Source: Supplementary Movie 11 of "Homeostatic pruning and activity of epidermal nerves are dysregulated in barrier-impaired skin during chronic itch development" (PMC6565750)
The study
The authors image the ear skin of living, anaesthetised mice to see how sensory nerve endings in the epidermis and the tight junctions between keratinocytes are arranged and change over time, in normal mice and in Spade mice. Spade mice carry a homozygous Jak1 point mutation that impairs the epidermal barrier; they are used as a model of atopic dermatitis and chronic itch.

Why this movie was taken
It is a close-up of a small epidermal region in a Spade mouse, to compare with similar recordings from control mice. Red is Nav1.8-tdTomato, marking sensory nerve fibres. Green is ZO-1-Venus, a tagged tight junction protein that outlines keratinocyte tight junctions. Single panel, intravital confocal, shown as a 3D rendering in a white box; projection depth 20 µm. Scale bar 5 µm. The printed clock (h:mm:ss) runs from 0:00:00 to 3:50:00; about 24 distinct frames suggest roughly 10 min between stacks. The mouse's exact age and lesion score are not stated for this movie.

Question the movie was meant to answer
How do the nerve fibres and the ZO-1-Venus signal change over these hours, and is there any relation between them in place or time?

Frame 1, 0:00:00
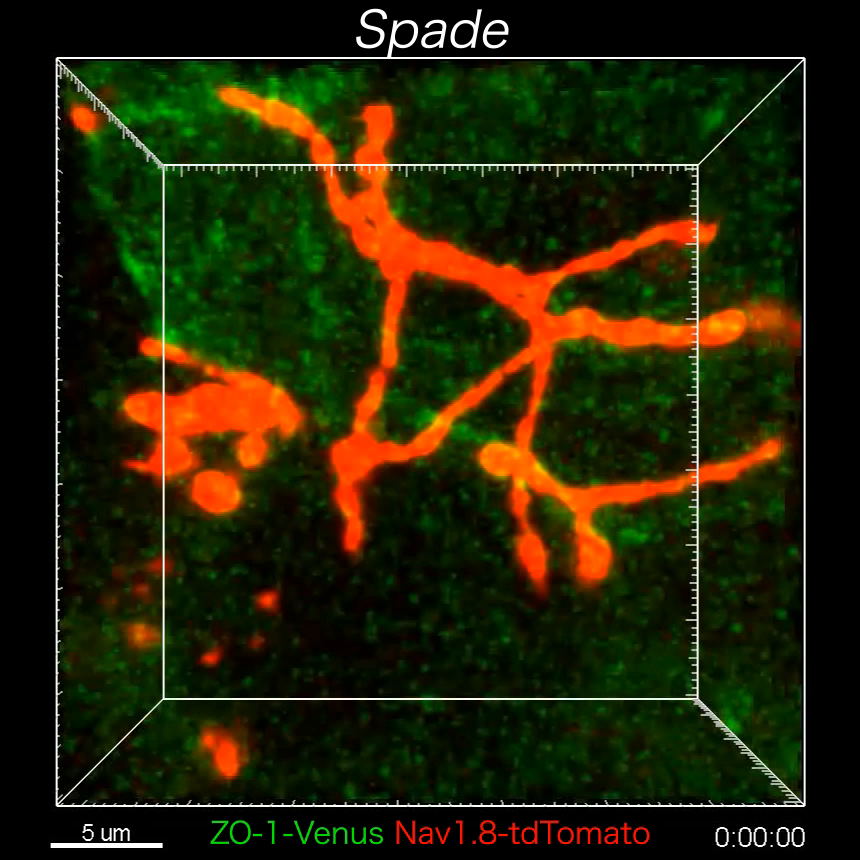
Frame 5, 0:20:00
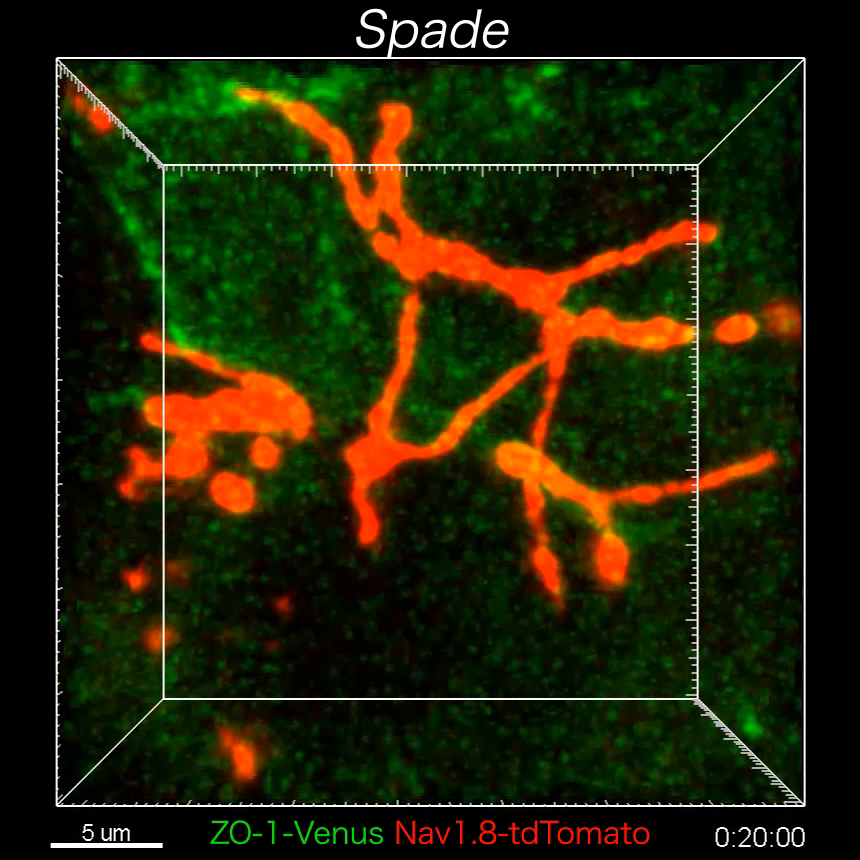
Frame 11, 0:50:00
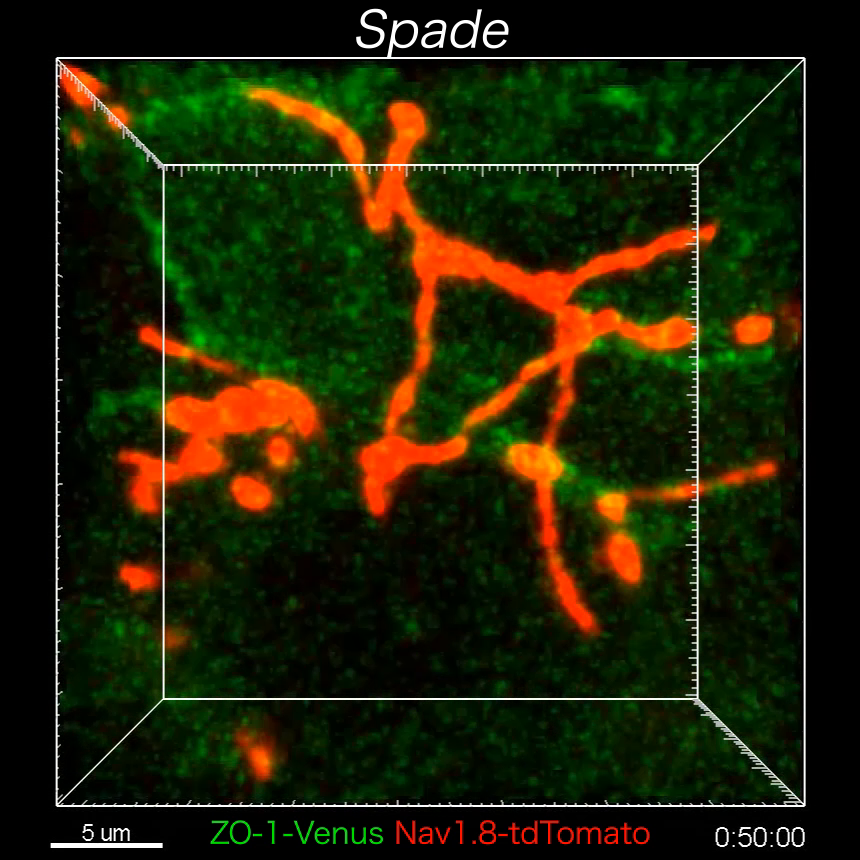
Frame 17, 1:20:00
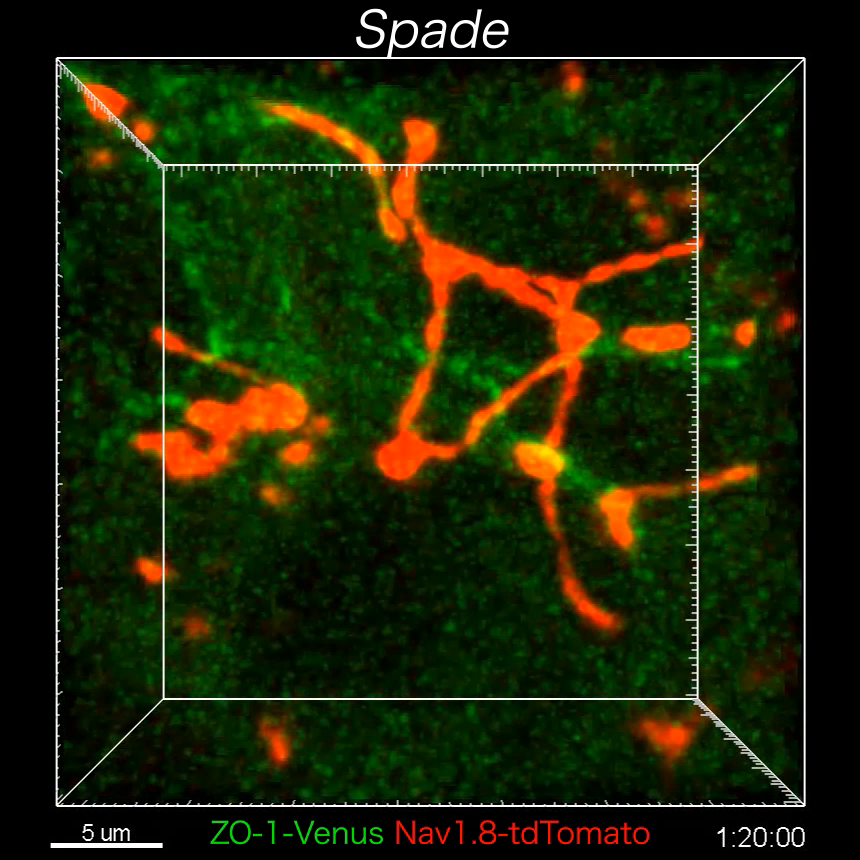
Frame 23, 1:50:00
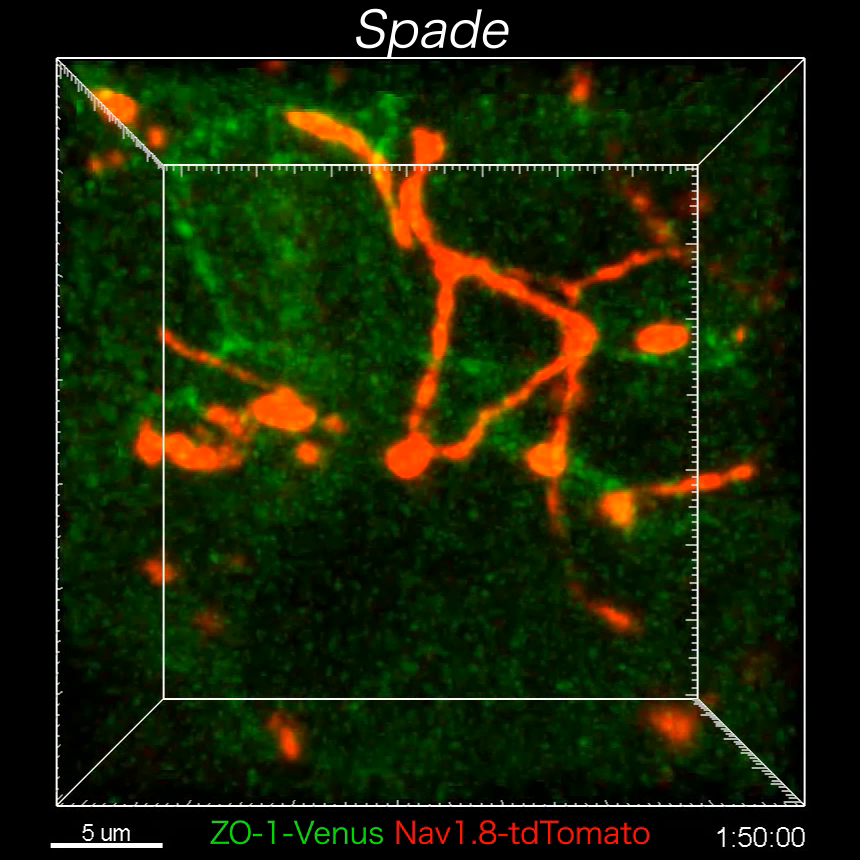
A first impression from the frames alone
Segments that overlap Venus at the start are largely the ones later severed. Seen: at 0:00 the side branch and its end, the oblique branch's swelling and the far upper limb already carry more overlapping Venus-channel signal than the trunk, descending branch or diagonal. These are the parts that part first (0:10, 0:20, 0:30, and 1:20 for the second side-branch cut), while the low-overlap loop survives. Exceptions: the outer upper limb and long lower branch fade late with little overlap. Inference: these segments may lie in or just above the junction layer, so position relative to the barrier would predict pruning better than a discrete ZO-1 band does. Stressed axon could instead be autofluorescent, or the overlap could be projection.

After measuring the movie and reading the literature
Starting junction overlap was not a reliable predictor
In one small patch of itchy mouse skin, two of the four nerve pieces that most overlapped tight-junction signal at the start clearly broke early, but one persisted, one only shortened, several low-overlap branches also vanished, and a second close-up showed the opposite pattern.

Sensory endings in mouse epidermis lie just under the tight junctions. The source paper argues that fibres caught by a newly forming junction are cut there in normal skin, and often are not in Spade skin. The first reader proposed that in this Spade close-up, starting overlap with ZO-1-Venus marks the branches later cut.

First, what could not be tested: segment depth, raw Venus intensity, mice without Venus, and other arbors scored blind. The rendered movie hides all four.

The starting pattern is there. At 0:00 the far upper limb, distal side branch, swelling and oblique segment carry green of 113-122 on saturated axon, against 68 on the trunk and 86-87 on the loop. Some green on every axon is the orange display colour. The oblique line is real Venus signal: the authors' ZO-1-only panel shows it without the trunk, and it remains when the axon is gone.

The fate half is weaker. Two of these four pieces clearly part early. The upper limb loses one of two contacts and shortens, still present at 3:50; the swelling persists. Five of 11 low-overlap pieces are also lost. Movie 7 includes this arbor and shows the side and lower-right branches bridging to a second trunk outside the crop.

Named pieces rank as claimed (AUC 0.83, or 0.72 if the retracting bottom stub counts as lost), but flanking green ranks them at 0.89 and the difference at 0.56. Three pieces do exceed their flank, so background is not the whole story. All arbor pixels give 0.67 (CI 0.50-0.77) to 0:30, 0.61 (0.52-0.69) to 2:30 and 0.45 by 3:50. A sustained positive relation appears in 0 of 5 other movies; Movie 9 is positive early (0.62). The same arbor in Movie 7 gives 0.41-0.50 from 0:00, and Movie 8 is reversed, 0.26-0.31, though the authors chose it to show an unpruned fibre. The pixel test measures loss of red and misses local cutting known in Movie 6. The Spade movies are in effect one field.

My conclusion, for this one field: a real ZO-1 line under part of one arbor, with remodelling that only partly coincides with it; starting overlap was not a reliable predictor. That the coincidence is chance is inferred, and depth as a cause is untested. Pruning at junctions, and its partial failure in Spade, are in the paper. Left over is one Spade segment parting along a standing junction line.

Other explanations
1. Position at or above the junction layer really favours early parting in this arbor. For: 2 of 4 high-overlap pieces part early, the oblique one along a persistent ZO-1 line; pixel AUC 0.67 (0.50-0.77) to 0:30 and 0.61 (0.52-0.69) to 2:30; Movie 9 early 0.62. Against: 0.45 by 3:50; 0.41-0.50 for the same arbor in Movie 7; reversed in Movie 8; limb not severed, swelling persists; axons on bright junction edges survive in Movie 7. Depth is unmeasured. About 20%.
2. Autofluorescence or stressed axon. Against: the oblique green remains where the axon has gone and is in the ZO-1-only panel. No Venus-free mouse is shown, so a contribution in the swelling is not excluded. About 5% as the main cause.
3. tdTomato bleed-through. Against: trunk invisible in the ZO-1-only panel of Fig S4e; green-only panel of Movie 6 has 30 on axon versus 27 flank. In Movie 8 it is 54 versus 30, which I attribute to the axon lying on the junction line but which does not by itself exclude bleed-through. About 3%.
4. Projection of green above or below the axon. Cannot be excluded; likely for the far upper limb, whose flank is the brightest (74 versus 16-53 elsewhere). It fits within the best explanation.

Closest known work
Nearest: PMC6565750 (opened; the source). Same: nerve pruning at junctions, and its partial failure in Spade. Differs: no per-segment starting overlap versus fate. Left as new after it: only one Spade segment parting along an already present ZO-1 line. PMC5127639 (opened, passages): ZO-1-Venus mouse, a new junction polygon appears beneath the old; explains moving junction lines, no nerve result in the passages returned. PMC10791129 (opened, term search with no match): keratinocyte-nerve contacts in human skin, from its abstract. PMC6450671 (not opened, abstract only): epidermal ensheathment of sensory neurites in Drosophila and zebrafish. Five searches returned no paper testing starting overlap against later pruning.

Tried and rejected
Raw overlap ranking of 17 pieces (AUC 0.83; 0.72 with the bottom stub recoded) is not accepted as evidence: drawn with fate known, pieces not independent, and flank green ranks them as well (0.89). Flank is not a clean explanation either: a kernel-smoothed surround gave AUC 0.20-0.49 from 0:00, opposite in direction, so the local-background result depends on scale. Whole-frame Movie 11 pixels: 0.62 (0.52-0.71), 0.52, 0.58 (0.52-0.64), 0.49. Wider arbor box including the limb: 0.62 (0.50-0.67), 0.61, 0.54, 0.59 (0.50-0.67), 0.50; restarted at 1:20: 0.46, 0.63 (0.52-0.74), 0.47. The pixel test finds a strong relation in Movie 8 (reversed), so it is not blind, but it does not pick out known local cutting in Movies 6 and 10; it counts loss of red, and long-lived offcuts count as kept. Depth could not be measured.

